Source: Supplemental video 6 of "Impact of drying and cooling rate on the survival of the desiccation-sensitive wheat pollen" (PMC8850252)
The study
The authors dry mature wheat pollen slowly in room air or quickly in a stream of dry air, cool and rewarm it slowly or fast, and test how water content and these rates affect ice formation and viability.

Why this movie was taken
It belongs to a set comparing fresh, 5 min fast-dried and 60 min air-dried pollen at two cooling/warming rates. This one shows pollen of line TRI 3633 air-dried for 60 min (60% relative humidity, about 23 °C), dusted on glass in a cryostage on a light microscope. No stain or fluorescent marker is described. The listed program is fast: 20 to −40 °C at 150 °C per min, 3 min hold, then back to 20 °C at 150 °C per min. Red text gives the phase (cooling, heating) and temperature; there is no clock or scale bar. The supplement calls it time-lapse and also "fresh", whereas the methods give real-time video (30 frames per s) for fast cooling, so playback speed is uncertain. The field can shift because of movement in the chamber.

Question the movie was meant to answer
Does the appearance of air-dried pollen, or of its surroundings, change during cooling and rewarming, and if so at what temperatures?

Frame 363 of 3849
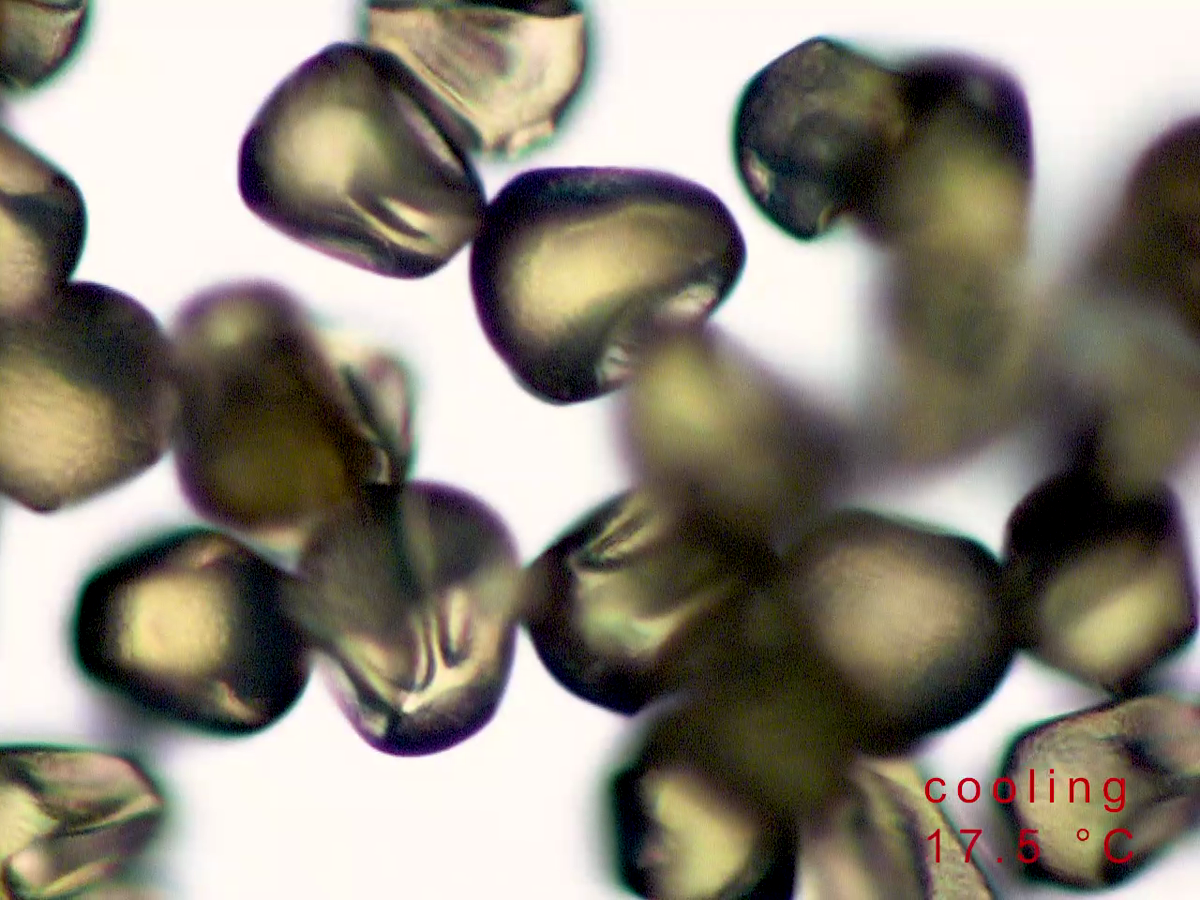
These are mature wheat pollen grains, each a large vegetative cell, normally packed with starch, that carries two sperm cells inside a thin, sporopollenin-rich exine and an inner intine. A grass grain has a single lidded pore through which it loses water, takes it up again on the stigma and sends out its tube. Wheat pollen is known to be shed wet and metabolically active, and it tolerates water loss poorly.

The experiment asks whether water left after an hour in air can still freeze. Intracellular ice would probably show as sudden darkening, because crystals scatter light; if most freezable water has gone, the cytoplasm may stay ice-free and simply become more viscous.

At 17.5 °C cooling has barely begun, so the grains' deformed shapes come from drying. Many are angular, with flattened or dented sides, and one in the close-up has sharp folds where its wall has buckled inward around a shrunken cell. Grass pollen lacks long furrows to guide folding, which fits these irregular dents. Most grains remain dense and dark-rimmed, but a few are thin, pale and crumpled, perhaps poorly filled or already collapsed. The dark rims are mostly refraction at the grain–air boundary, so they indicate neither ice nor viability.

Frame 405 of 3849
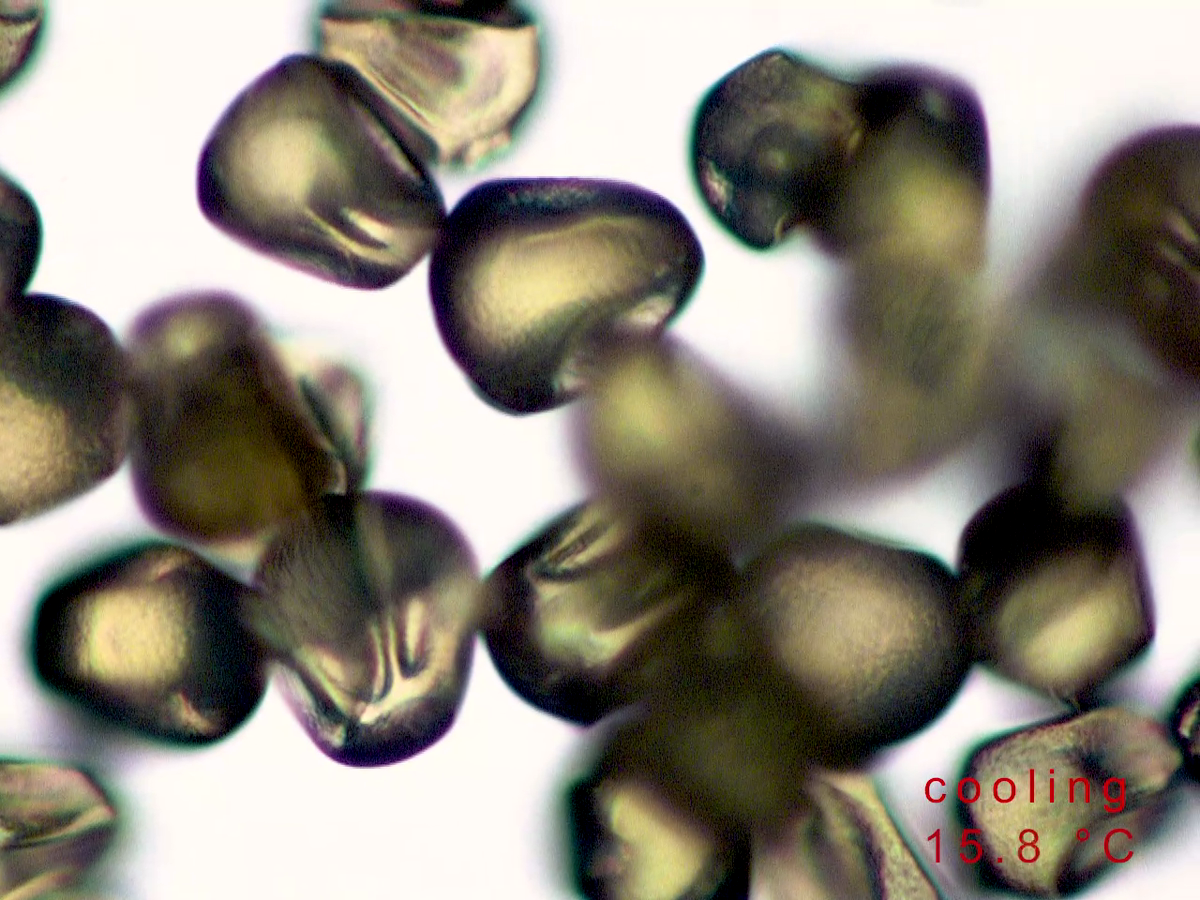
The pollen does not visibly respond to cooling from 17.5 to 15.8 °C, as expected this far above freezing. The grains keep their outlines, dents and internal brightness, and they shift together with the field, so none is swelling or shrinking measurably. Over so short and mild a step, the vegetative cells probably lose little more water; their cytoplasm and membranes should only become slightly more viscous.

One folded grain shows fine parallel wrinkles in its wall more clearly, but they were already faintly present and a small focus change sharpens them. They probably formed during drying, as the wall crumpled around the shrinking cell.

The space between grains stays clear, with no visible droplets. Room air at 23 °C and 60% humidity would have a dew point near 15 °C, so if the chamber holds such air, condensation could soon begin on the cold glass or grains, outside the cells.

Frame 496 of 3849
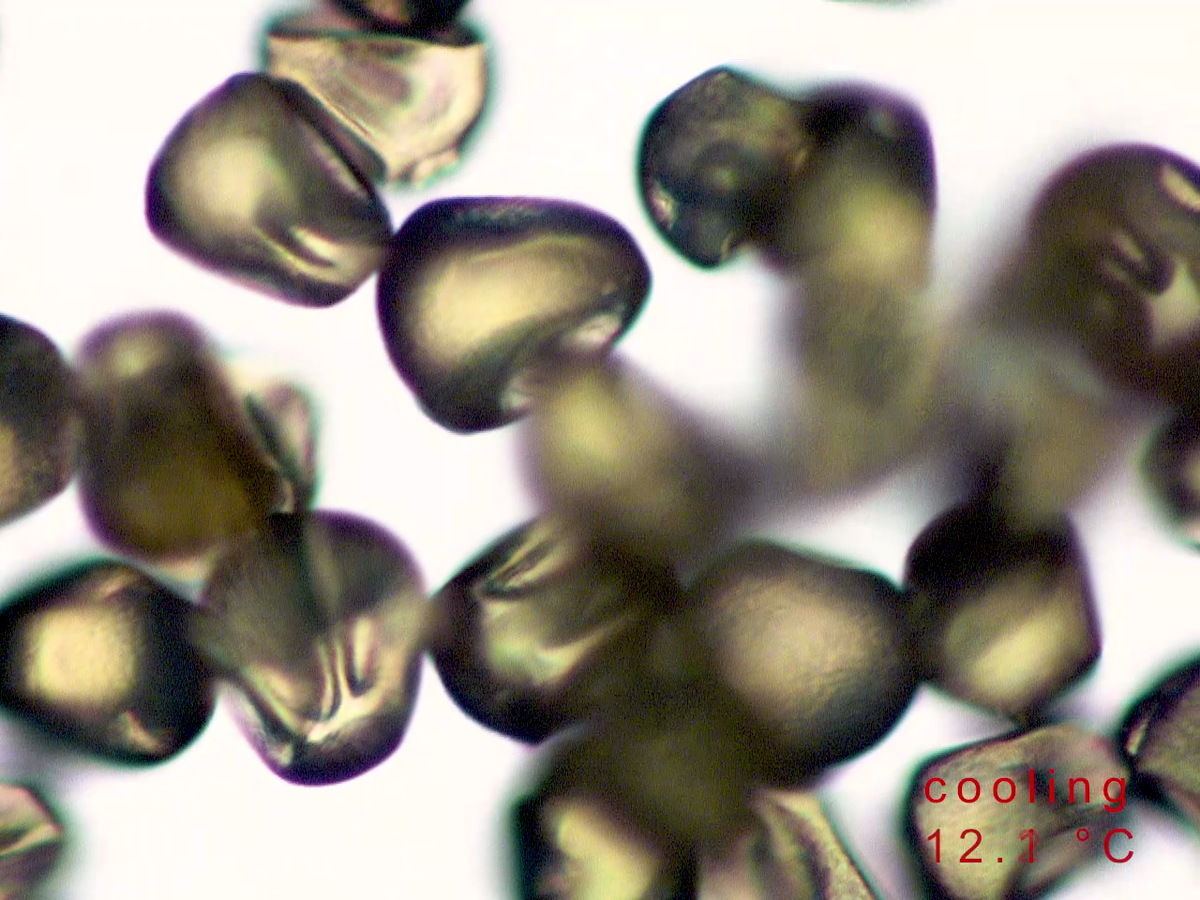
The pollen still shows no response as it cools from 15.8 to 12.1 °C. Each grain keeps its dents, folds and translucency while the whole group drifts together, so the vegetative cells are neither shrinking measurably nor darkening. Ice could not form at this temperature anyway.

Cooling may still matter at a scale this unstained view cannot show. In other pollens, drying packs membrane phospholipids closer together and raises the temperature at which they pass from fluid to gel. Partly dried wheat membranes might therefore begin to stiffen above 0 °C, with no change in the grain's outline.

The sample has now passed the roughly 15 °C dew point I estimated for room air, yet no droplets appear on the glass or between grains. The chamber air is probably drier than the drying room, although droplets too small to resolve, or a lag before they nucleate, remain possible.

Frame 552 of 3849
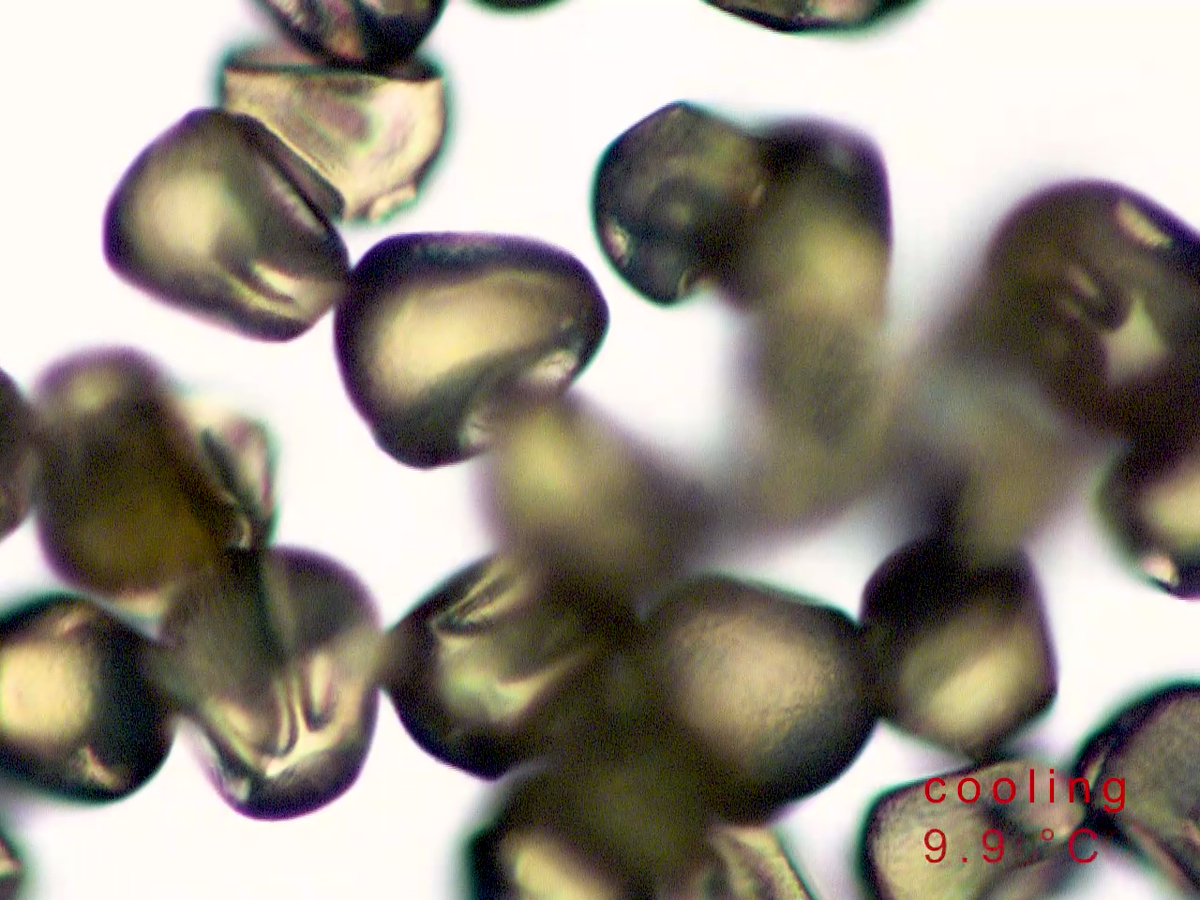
The pollen remains unchanged as it cools from 12.1 to 9.9 °C. The buckled walls keep the same folds and the cell interiors pass the same light, while touching grains hold their contacts as the whole group shifts.

Time probably matters here as much as temperature. At the listed 150 °C per minute, this step lasts just under a second, and even at half that rate it would take about two seconds. The hour in air gave the vegetative cells time to lose water and crumple, but a second or two allows almost no further exchange through wall and pore. The cells therefore probably carry essentially the water content set by drying into the subzero range, so any later ice would reflect that remaining water.

Metabolism should be slowing in any living grains, but their outlines cannot report this or distinguish living from dead cells. The spaces between grains still show no condensation, which further favours dry chamber air.

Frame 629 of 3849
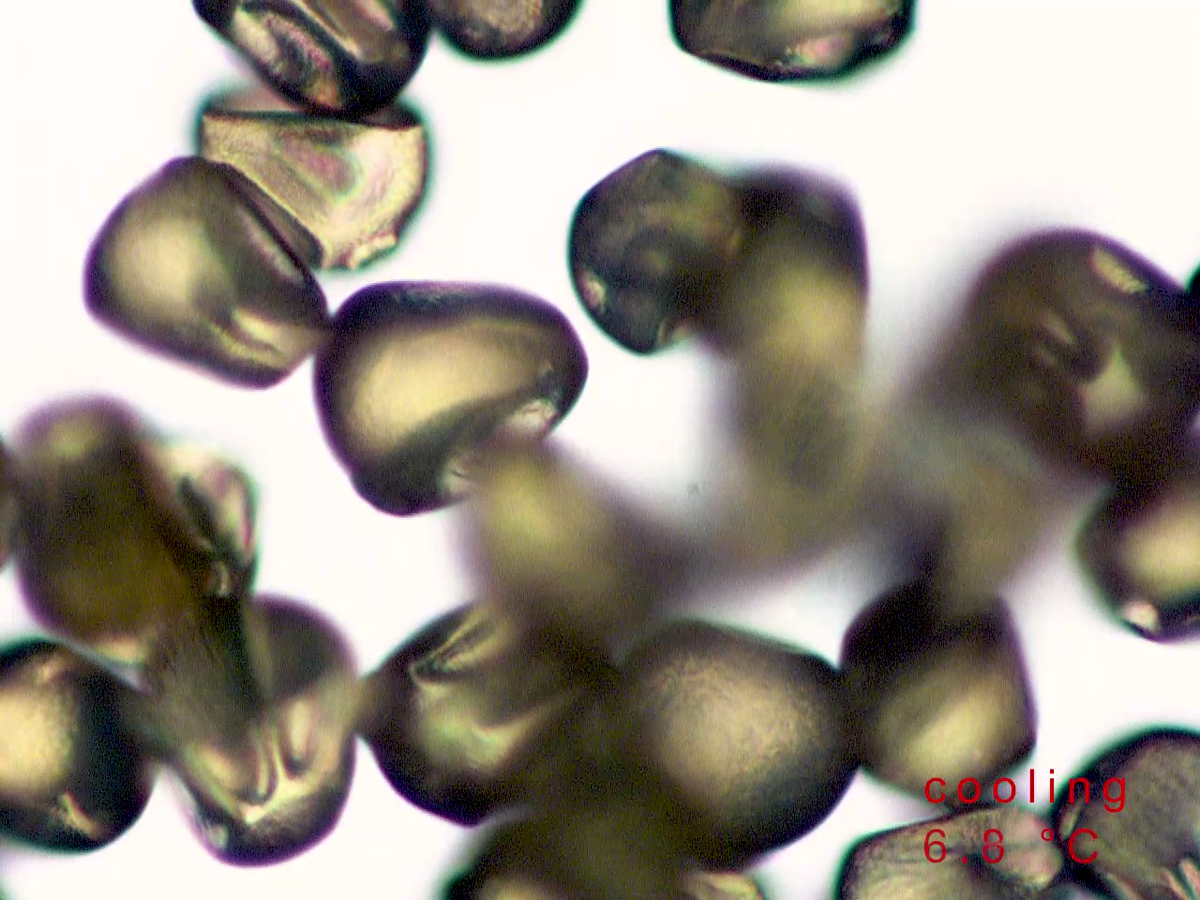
The pollen still shows no response between 9.9 and 6.8 °C. The vegetative cells keep the same translucency and the buckled walls keep their folds, including the paired ridges in the most crumpled grain, while all the grains shift together.

Those folds offer a rough check on water uptake. If liquid water were reaching a grain, its cell would probably swell and push the dents outward; no dent shallows here, although a few seconds might be too short to reveal slight wetting. The spaces between grains also remain free of visible droplets.

The setting matters for what follows below 0 °C. The grains sit in air, so no freezing liquid surrounds them to seed ice through the wall or pore. Any freezable water left inside may therefore supercool until each cell nucleates its own ice, or until frost or a frozen neighbour seeds it. Grains that freeze would probably do so well below 0 °C and at different moments.

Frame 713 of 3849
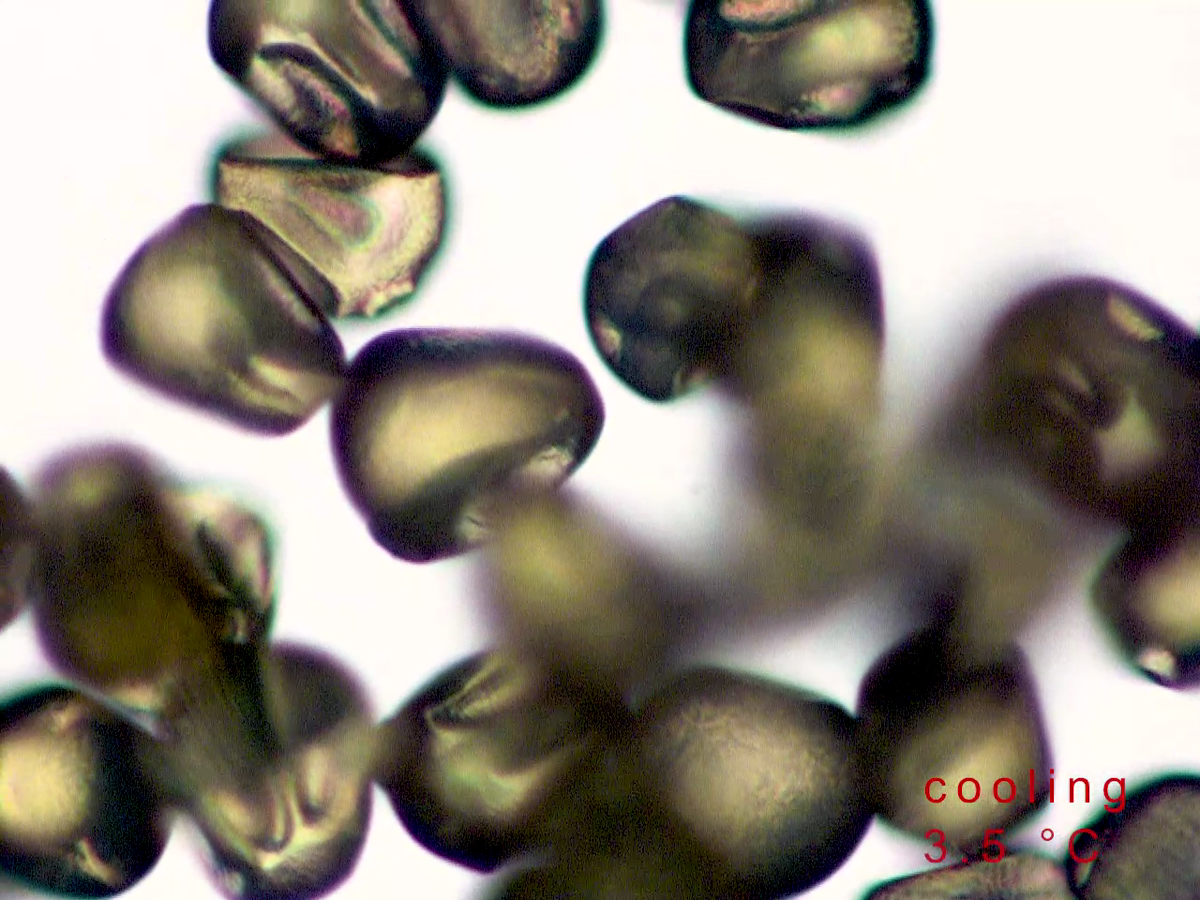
The pollen again shows no sign of a cellular response, now from 6.8 to 3.5 °C. Near 4 °C all the grains dim slightly in a single step, but they do so together and undo a shared brightening from near 14 °C, so this reports the camera and not the cells. Outlines hold as the group drifts together, and the spaces between grains stay free of droplets. This is still above the melting point of pure ice, so it says nothing yet about whether the remaining water can freeze.

The grains do differ before any ice is possible. The compact, angular grain beside the out-of-focus cluster is much darker than its smooth neighbour, and it was also the darker one at 6.8 °C. Its dents and overlap with other grains, and perhaps its packed starch, probably deflect more light. Freezing should therefore be judged by sudden darkening within one grain, not by how dark a grain looks.

Crossing 0 °C need not bring a change either. Drying concentrates sugars and other solutes in the cytoplasm, which lowers its equilibrium freezing point even before any supercooling.

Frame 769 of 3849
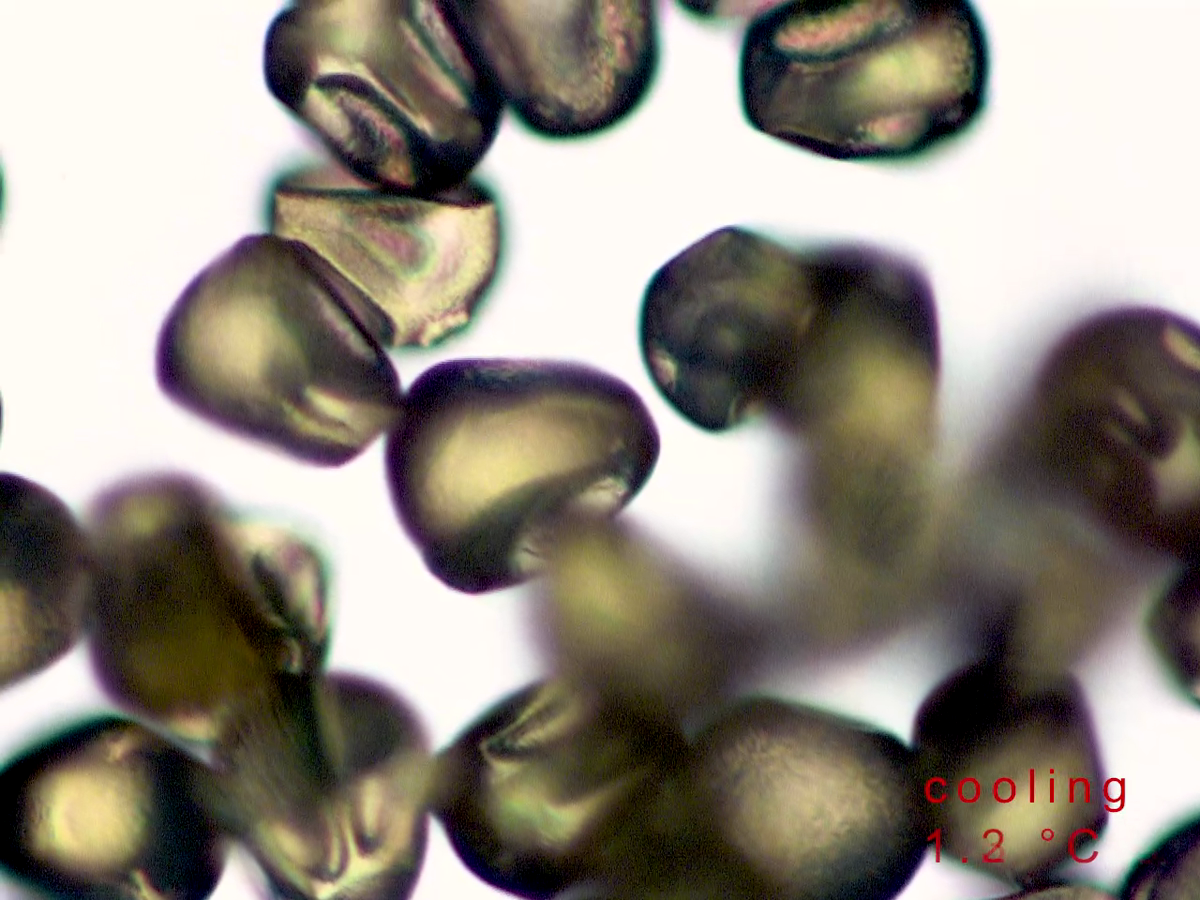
The pollen still does not visibly respond as it cools from 3.5 to 1.2 °C. Its vegetative cells keep their translucency and dents while the group drifts together, and no droplets form between the grains. The remaining water is still above the melting point of pure ice, so the grains' shapes and brightness here serve as the ice-free baseline for the subzero stretch.

Not every grain will report freezing equally well. The pale, half-round grain wedged among fuller neighbours passes light through most of its width and has a ragged flap at its edge, both unchanged. It is probably mostly folded wall around little cytoplasm and starch, either poorly filled or collapsed, so it may hold too little water for ice to darken it much. The smooth, rounded grain below it has a broad bright centre and probably more contents, so sudden darkening there would be a clearer sign of intracellular ice.

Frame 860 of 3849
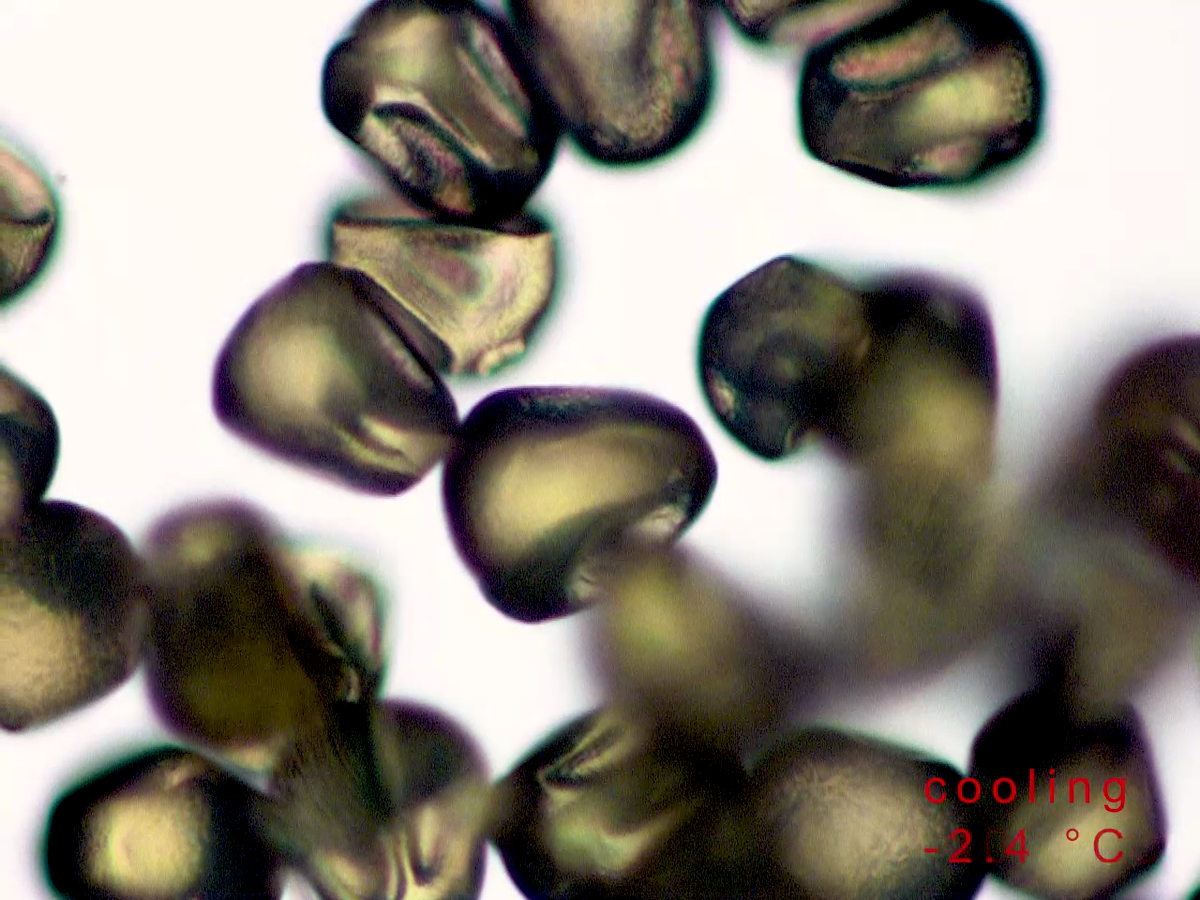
The pollen passes 0 °C and reaches −2.4 °C without visible freezing. Just below zero, at about −1.0 °C, the grains do darken in one step, but ice cannot be the cause: full grains, the blurred cluster and the pale, half-round grain with little inside all dim together, as they did near 4 °C, so the camera's contrast has shifted. No vegetative cell darkens on its own. The smooth, rounded grain keeps its broad bright centre relative to its rim, the pale half-round grain keeps its flap, the dents hold as the group drifts together, and no frost is visible between the grains.

This is now below the melting point of pure ice, but it does not yet show supercooling. Cytoplasm with about 1.3 osmoles of solute per kilogram of water would have its equilibrium freezing point near −2.4 °C, and drying has probably concentrated these cells well beyond that.

The drying air suggests a limit. Cells fully equilibrated with 60% humidity would hold water so tightly that ice should not be stable until roughly −50 °C, below the program's minimum. An hour may not have brought every grain that far, so wetter grains could still freeze during the remaining descent.

